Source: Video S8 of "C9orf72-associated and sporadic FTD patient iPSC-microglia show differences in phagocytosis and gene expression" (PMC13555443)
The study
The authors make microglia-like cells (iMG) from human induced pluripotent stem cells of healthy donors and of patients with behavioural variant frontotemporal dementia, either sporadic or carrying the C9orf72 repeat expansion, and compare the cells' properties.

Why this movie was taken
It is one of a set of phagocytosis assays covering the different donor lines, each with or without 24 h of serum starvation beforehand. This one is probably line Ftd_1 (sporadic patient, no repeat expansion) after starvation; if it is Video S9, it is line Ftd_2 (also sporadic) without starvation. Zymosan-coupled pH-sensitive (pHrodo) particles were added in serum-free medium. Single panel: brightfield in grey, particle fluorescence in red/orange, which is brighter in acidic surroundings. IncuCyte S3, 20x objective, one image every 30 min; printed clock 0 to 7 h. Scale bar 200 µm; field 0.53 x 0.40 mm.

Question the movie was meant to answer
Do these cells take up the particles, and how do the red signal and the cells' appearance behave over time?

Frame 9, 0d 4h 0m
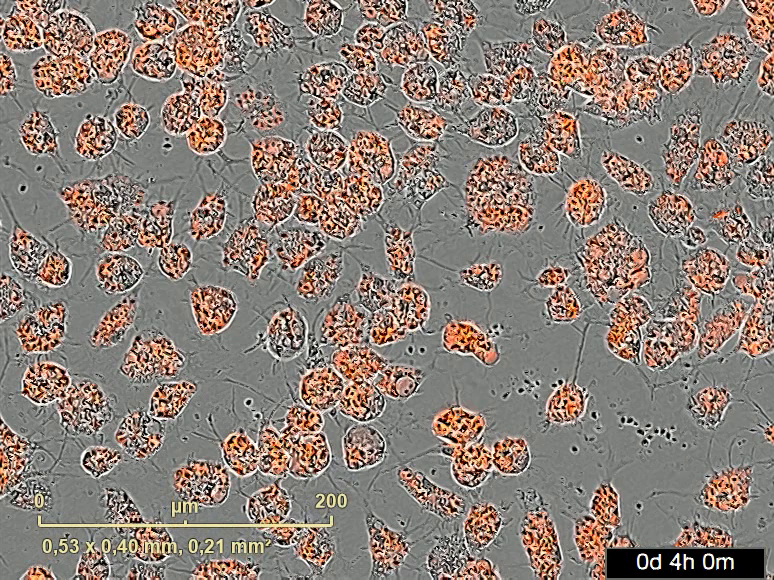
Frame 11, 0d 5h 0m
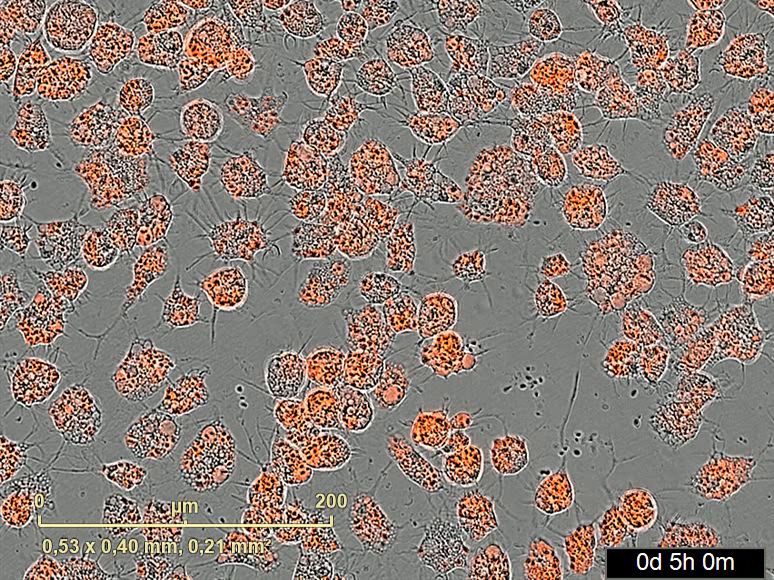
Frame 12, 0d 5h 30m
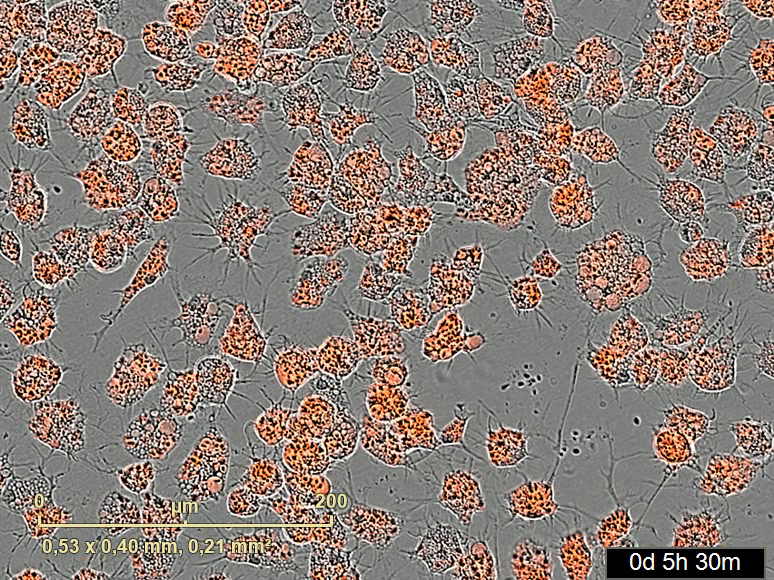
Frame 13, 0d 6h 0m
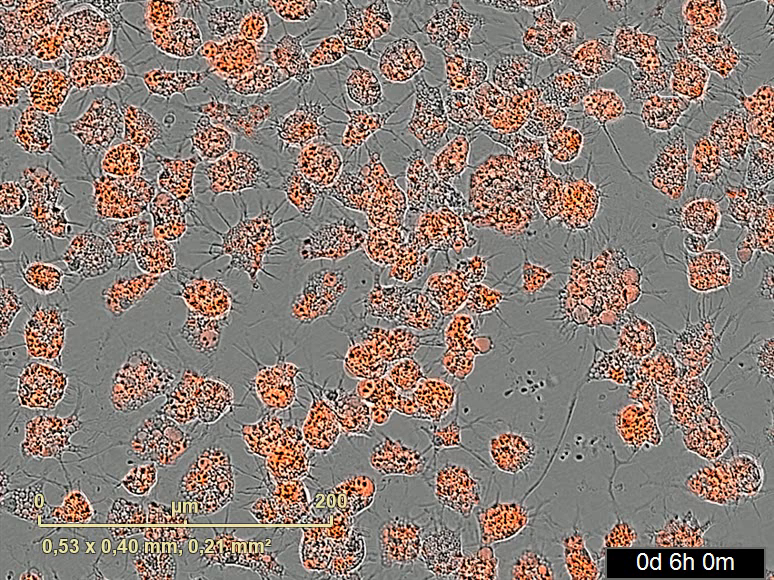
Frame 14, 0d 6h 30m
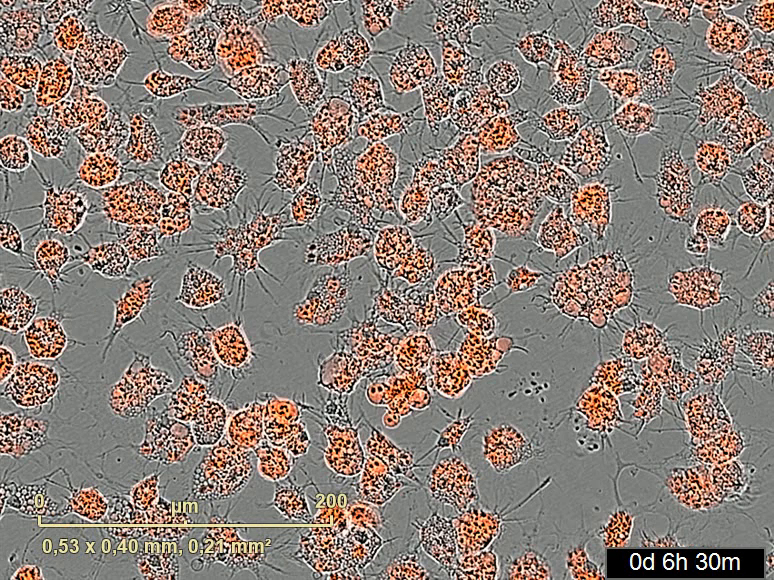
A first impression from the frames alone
A smooth fluorescent bulge protrudes from a loaded cell for about 2.5 h. By 4 h this cell carries a round, evenly labelled bulge that projects beyond its main outline, with a smaller swelling possibly present at 3 h 30 min. Probably the same bulge is present in every frame to 6 h 30 min while the body turns and joins the cluster. Blebs usually retract within minutes and carry no acidic label. A bulge this long-lived and evenly labelled is better explained by a swollen phagolysosome pushed to the edge, where released dye fills the lumen. A more speculative reading is an early stage of shedding a large vesicle, as in exopher-like disposal of undigested cargo. No release is seen. Most neighbours keep their smooth compartments inside the cell outline, so the edge position is unusual.

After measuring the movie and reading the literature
A glowing bulge on a particle-filled microglial cell
One human microglia-like cell packed with fluorescent yeast particles carries a smooth red bulge, about 11 micrometres wide, at its edge for about two and a half hours; it may be a swollen digestive compartment, but that was not tested, and it was not seen to be shed.

What cannot be tested comes first. The movie is a compressed single-plane overlay taken every 30 min, with no membrane, lysosome or independent pH label. What the bulge is, and why it forms, is therefore untested.

What is seen is sound but small: one bulge on one cell. A swelling appears at 3 h 30 min at the tip of a tapered, particle-filled tail that was present from 2 h 30 min. From 4 h to 6 h 30 min, 6 of 6 frames, it is a smooth red sphere 10-11 um across that projects beyond the outline while the cell turns and joins a cluster. Its texture is far smoother than the body (grey SD 7-14 against 58-72), and its red level is 0.88-1.01 times the body's. Light spilling from the body does not explain this: glow beside neighbouring cells falls to 5-7 within 4-6 px, while the bulge reads 72-114 and drops sharply at its own rim.

The preferred reading, at about 60%, is a swollen phagolysosome pushed to the edge. Smooth red spheres also lie inside other cells, and at least four smooth spheres or domes, in this movie and in S7 (same line, unstarved), hold one or two dark particles. This support is indirect. The followed bulge holds no visible particle, it grew from a tail instead of being seen to leave the interior, and both bulge and body fade by about a third between 4 h and 6 h 30 min. A particle-poor lobe with leaked dye (about 25%) or an attached fragment (about 10%) remains possible.

Repeats are weak. Two of five other movies show a broadly similar dome or bulge: S7, and S2 from a healthy starved line. The only necked example, in S7, is recognised in one frame, so persistence of a necked bulge rests on one cell. Because a dome occurs in a healthy line, nothing ties the structure to disease, and no rates were measured.

Shedding is unsupported: no release was seen in 2.5 h. After a stage jump, a smooth patch inside an outline near the predicted place might be the same object.

The source paper's text, Figure 6 and the supplement passages read do not mention it. The nearest opened paper describes acidic vacuoles after particle uptake, though it says zymosan does not give such extensive vacuolation. What is left as new is a single hours-long edge bulge in a zymosan-loaded human microglia-like cell, which is of low interest without LAMP1, membrane and z-stack data.

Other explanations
(a) Particle-poor lobe or long-lived bleb, with dye leaked into the cytosol: about 25%. For: forms at the tip of a pre-existing tail, has a neck, holds no particle. Against: leaked pHrodo at neutral pH should be dimmer than the body (established knowledge), yet the ratio is 0.88-1.01; but the overlay is compressed display colour, so this is weak. Serial blebs cannot be excluded at 30-min sampling.
(b) Attached small cell or fragment: about 10%. For: neck looks narrow in frames 12-13 (by eye). Against: no free object seen arriving; swelling appears on the cell's own tail in frame 8. 30-min gaps leave room.
(c) Exopher-like shedding in progress: about 3%. For: stalked shape, loaded cell. Against: 0 of 1 released in 2.5 h; smooth patch inside an outline afterwards, uncertain. Free shed vesicles were not systematically searched for.
(d) Optical, splice or compression artefact: under 2%; six consecutive frames and the glow control speak against it.
(e) Nucleus at the edge: unlikely, as label there would have to be glow.

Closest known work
Nearest opened: PMC13765058. Same: particle uptake gives large acidic (neutral-red) vacuoles, often with particles, in RAW 264.7 and other cells. Differs: calcium sulphate; it states that zymosan does not give such extensive vacuolation; no stalked bulge in the passages read. Left as new: one zymosan-loaded human microglia-like cell with a labelled edge bulge lasting 2.5 h.
PMC1988836 (opened): vacuoles to 10-15 um in macrophages after yeast extrusion, not with beads; inside the cell.
PMC13143211 (opened): pHrodo-yeast phagosomes, swollen endosomes without PIKfyve; Dictyostelium.
PMC9163141 (opened): release of soluble phagolysosome content; no bulge.
PMC10023159 (abstract only): neuronal exophers in C. elegans; these are released, this is not.
PMC11599563 (abstract only): LAMP-1-positive, non-acidic vacuoles in hypotonic medium.
PMC10279871 (abstract only): C9orf72 iPSC-microglia; no such structure in the abstract.

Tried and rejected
Detector 1 missed the known bulge; its zeros were discarded. Detector 2 found it in 6 of 6 frames 9-14, but its edge criterion (background share at least 0.35) passed only 4 of 6 (frames 11 and 14 gave 0.33 and 0.32), so it is too strict for rates. Its one edge hit in S2 (frame 1) was not inspected; its lower-threshold hit in S16 (frame 4) was a granular cell, a false positive. No frequency by line or treatment is claimed. Glow rejected. The first reader's remark that an edge position is unusual is weakened: one other cell in frame 14 shows three smooth bulges at about (375,392), (420,398), (392,418). Fate after frame 14 is not testable with confidence because of the stage jump.

